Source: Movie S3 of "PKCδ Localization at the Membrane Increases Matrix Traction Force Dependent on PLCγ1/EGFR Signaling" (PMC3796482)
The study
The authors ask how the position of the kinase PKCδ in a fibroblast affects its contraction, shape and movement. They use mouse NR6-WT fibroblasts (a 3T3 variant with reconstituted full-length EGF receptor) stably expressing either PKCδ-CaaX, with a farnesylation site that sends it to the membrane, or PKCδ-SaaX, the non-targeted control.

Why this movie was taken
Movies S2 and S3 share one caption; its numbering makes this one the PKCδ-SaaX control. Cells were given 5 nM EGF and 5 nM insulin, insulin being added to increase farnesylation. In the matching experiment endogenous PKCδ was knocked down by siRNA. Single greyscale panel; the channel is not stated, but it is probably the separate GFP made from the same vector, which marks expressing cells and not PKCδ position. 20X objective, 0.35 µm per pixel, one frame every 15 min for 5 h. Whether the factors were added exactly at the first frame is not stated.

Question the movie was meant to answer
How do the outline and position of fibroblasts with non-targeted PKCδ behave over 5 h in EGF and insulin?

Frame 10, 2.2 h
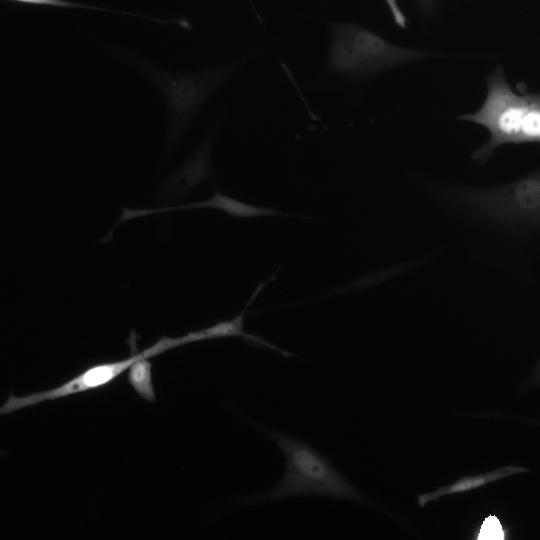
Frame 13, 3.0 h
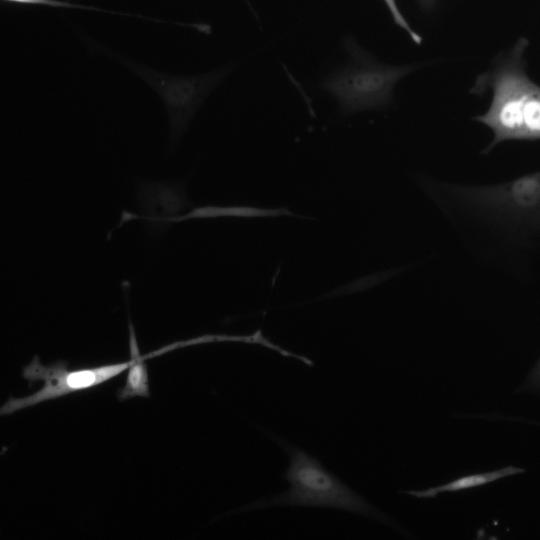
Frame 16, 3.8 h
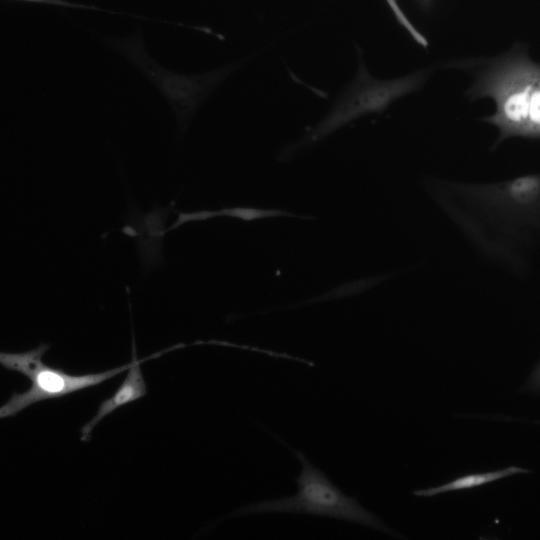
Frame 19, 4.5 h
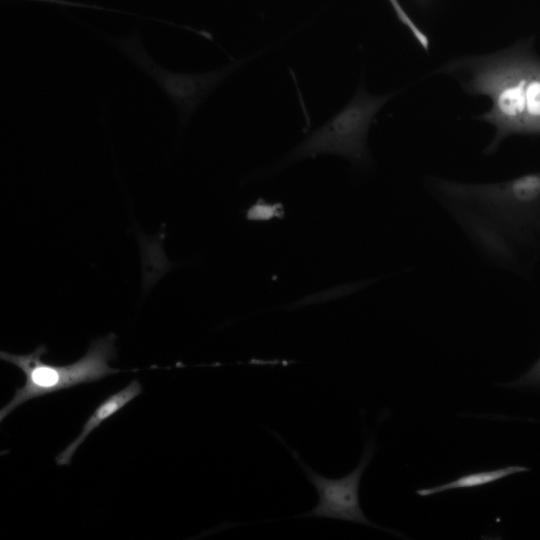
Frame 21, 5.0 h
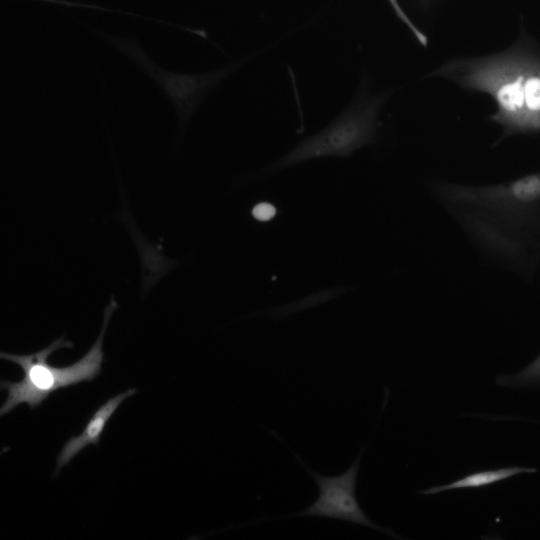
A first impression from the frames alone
Process tip seems cut off from its parent, shortens, then re-extends and persists. Seen: the process is a continuous thread to the field edge until 3.0 h. By 3.2 h the stem is not visible and only a short curved end remains; it is shorter at 3.5 h, longer at 3.8 to 4.0 h, and a thin rod through 5.0 h without reaching the edge. Known: nucleus-free cell fragments can keep an active cytoskeleton. Inference: a very small neurite-like fragment may contract, re-extend and survive at least 1.75 h. The dim upper cell is close by at the time of separation and could have mechanically cut it. A stem too thin to detect is the main alternative.

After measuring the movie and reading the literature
One snapped-off cell tip shrinks, then stretches again
In one event, the thin tip of a fibroblast arm appears to come apart from its cell, shrink to under half its length and regain full length within about half an hour as a thin rod with no visible nucleus, although a hidden thread or a neighbouring cell may have helped to pull it out.

What could not be tested comes first. There is no bleaching, membrane, actin or nuclear label, so active regrowth and complete severing are inferences from one event.

A fibroblast outside the field sends a thin process into view. Over two hours its tip advances about 15 um while the stem thins roughly fourfold. The visible stem is then lost between 3.0 and 3.25 h. At the field edge it is present in 5 of 5 preceding frames and absent in 8 of 8 that follow. Gaps alone mislead in this compressed movie, since one at frame 10 refills. But averaging the later frames reveals a fainter arm of another cell crossing the site and still no stem, only a stationary remnant spot. Separation is the best reading; a fibre empty of GFP is not excluded.

The distal piece shortens from 22 to 10 um in half an hour and widens, recovers 22 um in the next half hour, and lasts to the end of the movie. A second measurement with hand-placed axes gives the same course. My first brightness measurement suggested near-constant content. A stricter one does not fully support that: with local background the total dips 17% at the most compact frame and rises 29% in the next. Compact shape and nearby cell glow may explain this, but modest refilling cannot be ruled out.

The main rival for the regrowth is the dim neighbour, which touches the lower end in frames 15-19. Its edge recedes only about 1-2.5 um from frame 15 to 16, while the upper end moves about 9.8 um in the opposite direction. Pulling at the lower end alone would not do this. Pulling combined with a hidden elastic tether could. Whether the neighbour caused the break is not decidable.

The event is not typical. Of five thin processes lost or withdrawn in this movie, only this one left a lasting, re-lengthening rod; the others retracted, vanished or left a dot. No clear repeat was found in the 2 other movies: S2 has one ambiguous tip and S1 is not testable.

The paper does not report it. Figures 4b and 5b, from this experiment, give speed and protrusion number; Figures 2 and 3 show other assays. The nearest opened work is the rupture of dendritic cells into motile cytoplasts; cut Dictyostelium fragments and enucleated fibroblasts also stay active. What remains is a single spontaneous case in a fibroblast process whose upper end returned to its starting place. It is an illustrative case of a known kind, not a new phenomenon.

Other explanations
1. Thread still there but too dim (about 0.15-0.2). For: stem gaps refill at frame 11, the S2 tip does the same, and brightness rises 29% from frame 15 to 16 in the wide tube. Against: edge segment 0.0 in 8 of 8 frames; average finds a dimmer arm but no stem. A GFP-empty fibre remains possible and could explain the upper end retracing its path by elastic tethering.
2. Passive stretching by the dim cell (about 0.3-0.35 as main cause). For: contact in frames 15-19 and receding cell edge. Against: the upper end moves first, further, and away from the cell; this rival needs a hidden upper tether as well.
3. New process of the dim cell (under 0.05): continuous identity in frames 13-17 and brighter than the adjacent cell margin.
4. Cut by the dim cell: not decidable. At frame 13 its edge is near the distal part, but the gap is about 20 um from the tip, near another cell's crossing arm; the stem was already thinning.
5. Drift, focus, splice (under 0.03): static spots move 2-3 px or less in frames 9-15; no repeated frames.

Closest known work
Nearest opened: PMC7265309, dendritic cells without microtubules or Lfc rupture into motile pieces or migratory cytoplasts. Same: a stretched cell breaks into active fragments. Different: cell type, drug or mutant, confinement, larger pieces.
PMC4552846 (opened): cut anucleate Dictyostelium fragments bleb; different: cut by hand, no thin regrowth.
PMC7500557 (opened): enucleated REF52 fibroblasts respread; different: whole-cell cytoplasts.
PMC7407199 (opened): Nckap1-null fibroblasts; no fragment event in the passages found.
Left as new: at most a spontaneous case in an unconfined fibroblast process, with regrowth to the former length and place, n = 1. From memory, not opened: Albrecht-Buehler 1980 on fibroblast microplasts, probably the direct precedent; Shaw and Bray on isolated growth cones.

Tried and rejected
Stem gap as proof of cutting: rejected, gaps refill at frame 11. Near-perfect brightness conservation: withdrawn after the local-background test. Single-frame line search: ambiguous in 16-18, replaced by averaging with the crossing arm as control.
Other lost processes in S3, by eye: the branch arm disappears between frames 13 and 14 and leaves only a dot; the bright cell's beaded tail shortens toward its parent and is gone by frame 21; the mid spindle cell's left end is a blob at frame 16 and is gone there at 17, when the cell rounds; the vertical arm shortens into its cell. None of these 4 leaves a re-lengthening rod. S2 tip as a repeat: not accepted.

